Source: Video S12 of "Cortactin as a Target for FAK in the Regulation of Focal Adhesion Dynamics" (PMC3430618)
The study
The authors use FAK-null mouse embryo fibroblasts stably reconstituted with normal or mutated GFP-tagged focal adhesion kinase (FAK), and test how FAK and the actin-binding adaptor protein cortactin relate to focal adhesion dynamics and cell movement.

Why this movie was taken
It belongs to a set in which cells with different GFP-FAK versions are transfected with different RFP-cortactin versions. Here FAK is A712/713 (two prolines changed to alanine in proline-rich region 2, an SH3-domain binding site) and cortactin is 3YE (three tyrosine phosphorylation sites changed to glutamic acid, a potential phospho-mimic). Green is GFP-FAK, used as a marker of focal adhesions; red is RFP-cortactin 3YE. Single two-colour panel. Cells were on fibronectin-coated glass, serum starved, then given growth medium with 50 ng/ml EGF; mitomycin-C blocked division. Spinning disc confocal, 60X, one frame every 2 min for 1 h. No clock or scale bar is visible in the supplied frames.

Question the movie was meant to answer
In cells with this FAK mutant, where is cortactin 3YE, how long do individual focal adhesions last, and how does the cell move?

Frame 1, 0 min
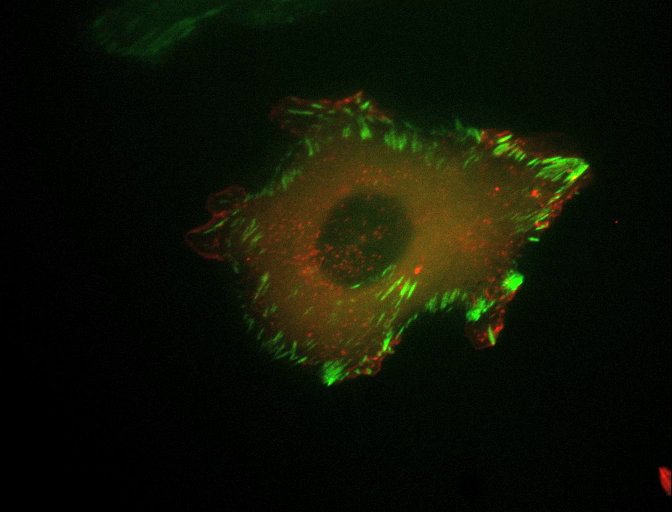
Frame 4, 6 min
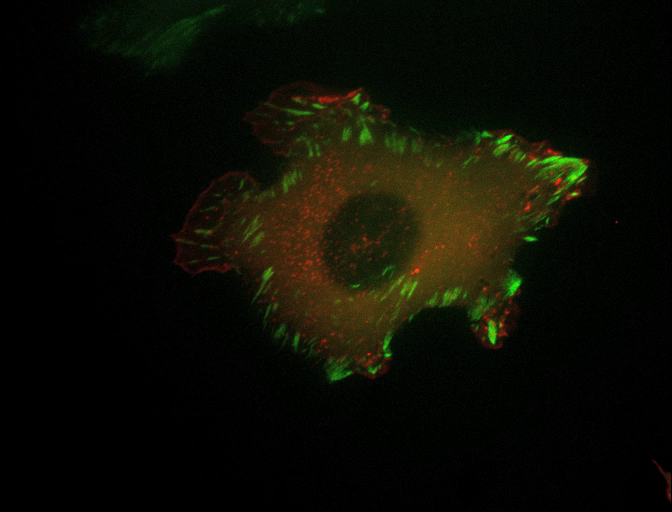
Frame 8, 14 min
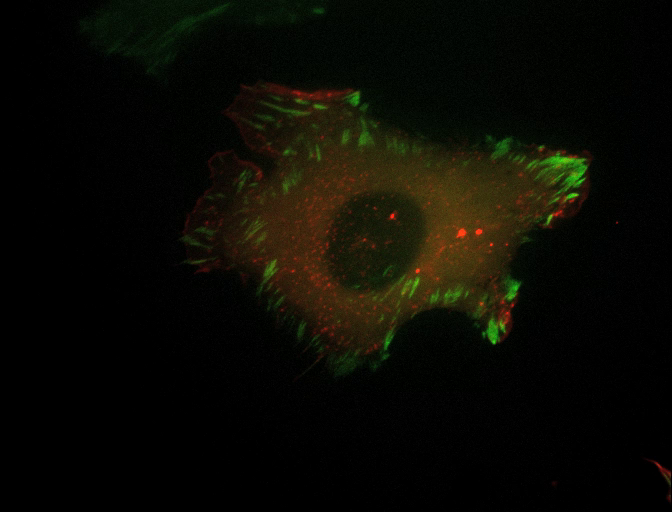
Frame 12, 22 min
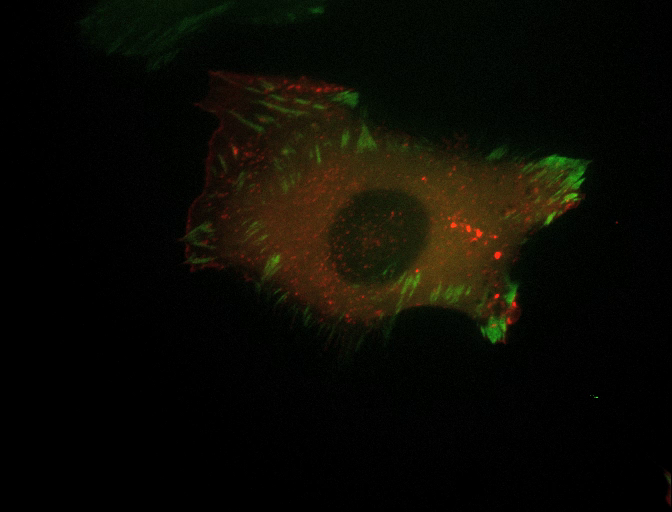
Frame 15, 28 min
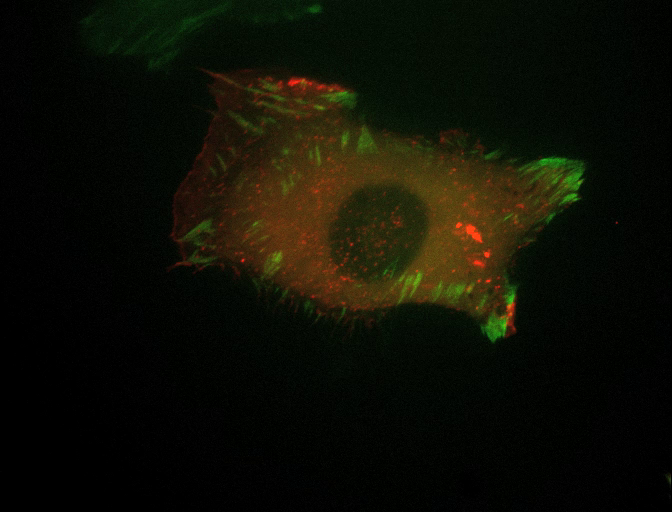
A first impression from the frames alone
Cortactin-rich margins are lost before the adhesions behind them thin, in the same order at three rear sites. Seen: the lower lobe loses its cortactin 3YE ruffle by about 12-14 min, and its GFP-FAK streaks shrink most clearly by about 22 min. The lower-right attachment keeps a cortactin-rich edge to about 32 min, which becomes internal puncta by 34-36 min; its compact GFP-FAK block thins into streaks from about 36-40 min. The right-hand corner has bright cortactin patches until about 20 min, is nearly free of them by about 30 min, and its adhesions become a sparse fan later. Known: protrusion and adhesion maintenance are coupled through Rac and Arp2/3. Inference: loss of local branched actin may commit a site to release, so cortactin loss could predict disassembly minutes ahead, even when the FAK PR2 site is mutated. Some lower-lobe adhesions were already dimming early, so the order there is the least secure.

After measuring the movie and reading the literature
Edge protein leaves before some cell grips fade
After correcting for fading, the edge protein cortactin halved before the grip-point signal did at two of three shrinking sites in one crawling cell, but at one of those two the grips had already begun to fade and without the correction the order reversed, so this is not a reliable forecast.

The needed causal tests cannot be run here, and the repeat test went against the claim: 0 of 3 testable other movies reproduce the main movie's lag.

When a cell pulls in part of its edge, it loses a thin actin-rich rim that pushes outwards and the adhesions that hold the edge down. The reader proposed that the rim, marked by cortactin 3YE, goes first at three sites and that its loss commits each site to release.

Two of the three sites show that order, at half-maximum and after correction for fading. At the lower-right attachment cortactin collapses at 32-34 min and FAK falls mainly from 34 to 44 min. Yet FAK is already below 75% of its peak after 20-26 min, and uncorrected FAK halves at 20 min, before cortactin. At the right-hand corner cortactin drops at 20-22 min and integrated FAK thins slowly, although it dipped early and its brightest streaks stay bright. At the lower lobe FAK falls from the first frame and both halve near 10 min. The correction matters because green fades more than twofold, and its reference may over-correct.

Five margin sectors had clear cortactin loss. FAK halved later in 5 of 5 after normalisation, but in only 2 of 5 raw, with 3 ties. Around the outline FAK follows cortactin by about 4 min, but the peak is broad (r 0.49 versus 0.43 at zero). Other movies give 0 (S7), 0-2 min (S10) or nothing above chance (S11). One S7 lobe loses its rim first, but its adhesions stay bright and pull off. New adhesions forming after protrusion (S10) give the same sign of lag.

Within the main cell, the concave lower margin has little bright cortactin, yet keeps adhesions all hour. This does not fit a simple need for a rim. I judge ordinary protrusion loss followed by contraction most likely (about 60%). That cause is inferred: neither myosin nor force was imaged, and cortactin's correlation with edge movement is weak.

The source paper measures leading-edge adhesion lifetimes and says 3YE localises to protrusions without rescuing turnover; Figs 8 and 9 do not plot this order. The nearest paper opened reports slower adhesion disassembly in fibroblasts lacking lamellipodia (PMC7407199). What remains new is a correction-dependent order at two sites in one cell. Local Rac or Arp2/3 inhibition with myosin imaging, in many cells, would test it.

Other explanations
(a) Measurement effect (about 25%). For: strong fading and early saturation; the lower-right order reverses without correction; 3 of 5 automatic events tie in raw FAK; the reference may over-correct; a sharp rim crosses half-maximum faster than a thick block. Against: at the right-hand corner cortactin drops first even in raw half-times (20 versus 24 min), and level correlation exceeds the shifted-sector null, which is true at zero lag as well.
(b) Local branched-actin loss commits a site to release (about 8%). For: 2 of 3 sites after correction; mean +4 min lag. Against: lower lobe simultaneous or reversed; FAK decline began before cortactin loss at the lower-right; 0 of 3 testable other movies repeat the lag; cortactin-poor concave arc keeps its adhesions. Global chronic loss of WAVE slows disassembly (PMC7407199) and of Rac leaves adhesion size and number largely unaffected (PMC3817791); both are indirect tests.
(c) Adhesion assembly after protrusion gives the mean lag. A contributor not separated here; visible in S10.
(d) FAK-cortactin binding drives release (about 3%). Against: this FAK lacks the PRR2 site and the paper reports no 3YE co-localisation with FAK WT at adhesions.

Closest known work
Nearest: PMC7407199 (opened, find passages). WAVE-deficient MEFs lack lamellipodia; disassembly is slower and lifetime longer on fibronectin. Same: lamellipodial machinery linked to adhesion turnover. Differs: global chronic loss, no local timing. What is left as new is only the local two-colour order, corrected, at 2 of 3 sites in one cell.
PMC3817791 (opened, find passages): Rac-deficient fibroblasts lack lamellipodia (abstract); adhesion size and number largely unaffected, components more mobile. No local order.
PMC2535565 (opened, find passages): adhesion formation, lamellipodium ruffling and withdrawal timed at one edge. Concerns assembly at the front.
PMC4167701 (opened, find passages): filopodia adhesion maturation depends on contact with a paused lamellipodium; brief contact gives rapid disassembly. Different adhesions, spreading cells.
PMC11217342 (abstract only): local contractility precedes adhesion sliding and disassembly.
The exact order at retracting margins was not found in seven searches.

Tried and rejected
Raw GFP timing was set aside because of fading, but it goes against the order: at the lower-right, raw half-time is 20 min versus corrected 38 min and cortactin 32 min; corrected 75% times (20-26 min) also precede cortactin loss. Fixed boxes for the concave arc misled because cell left the box, so it was judged by eye. Without right-side sectors the main lag stays +4 min (r 0.44 versus 0.39 at zero); differences give r 0.21 versus 0.18. Lower-lobe sectors alone scatter from -20 to +6 min, and their difference peak is at 0. A check returned no output; a check failed at S7 through poor segmentation and was replaced by a check. Loss events across many cells could not be counted: one main cell per movie was measured. Video S2 and the remaining movies were not opened.

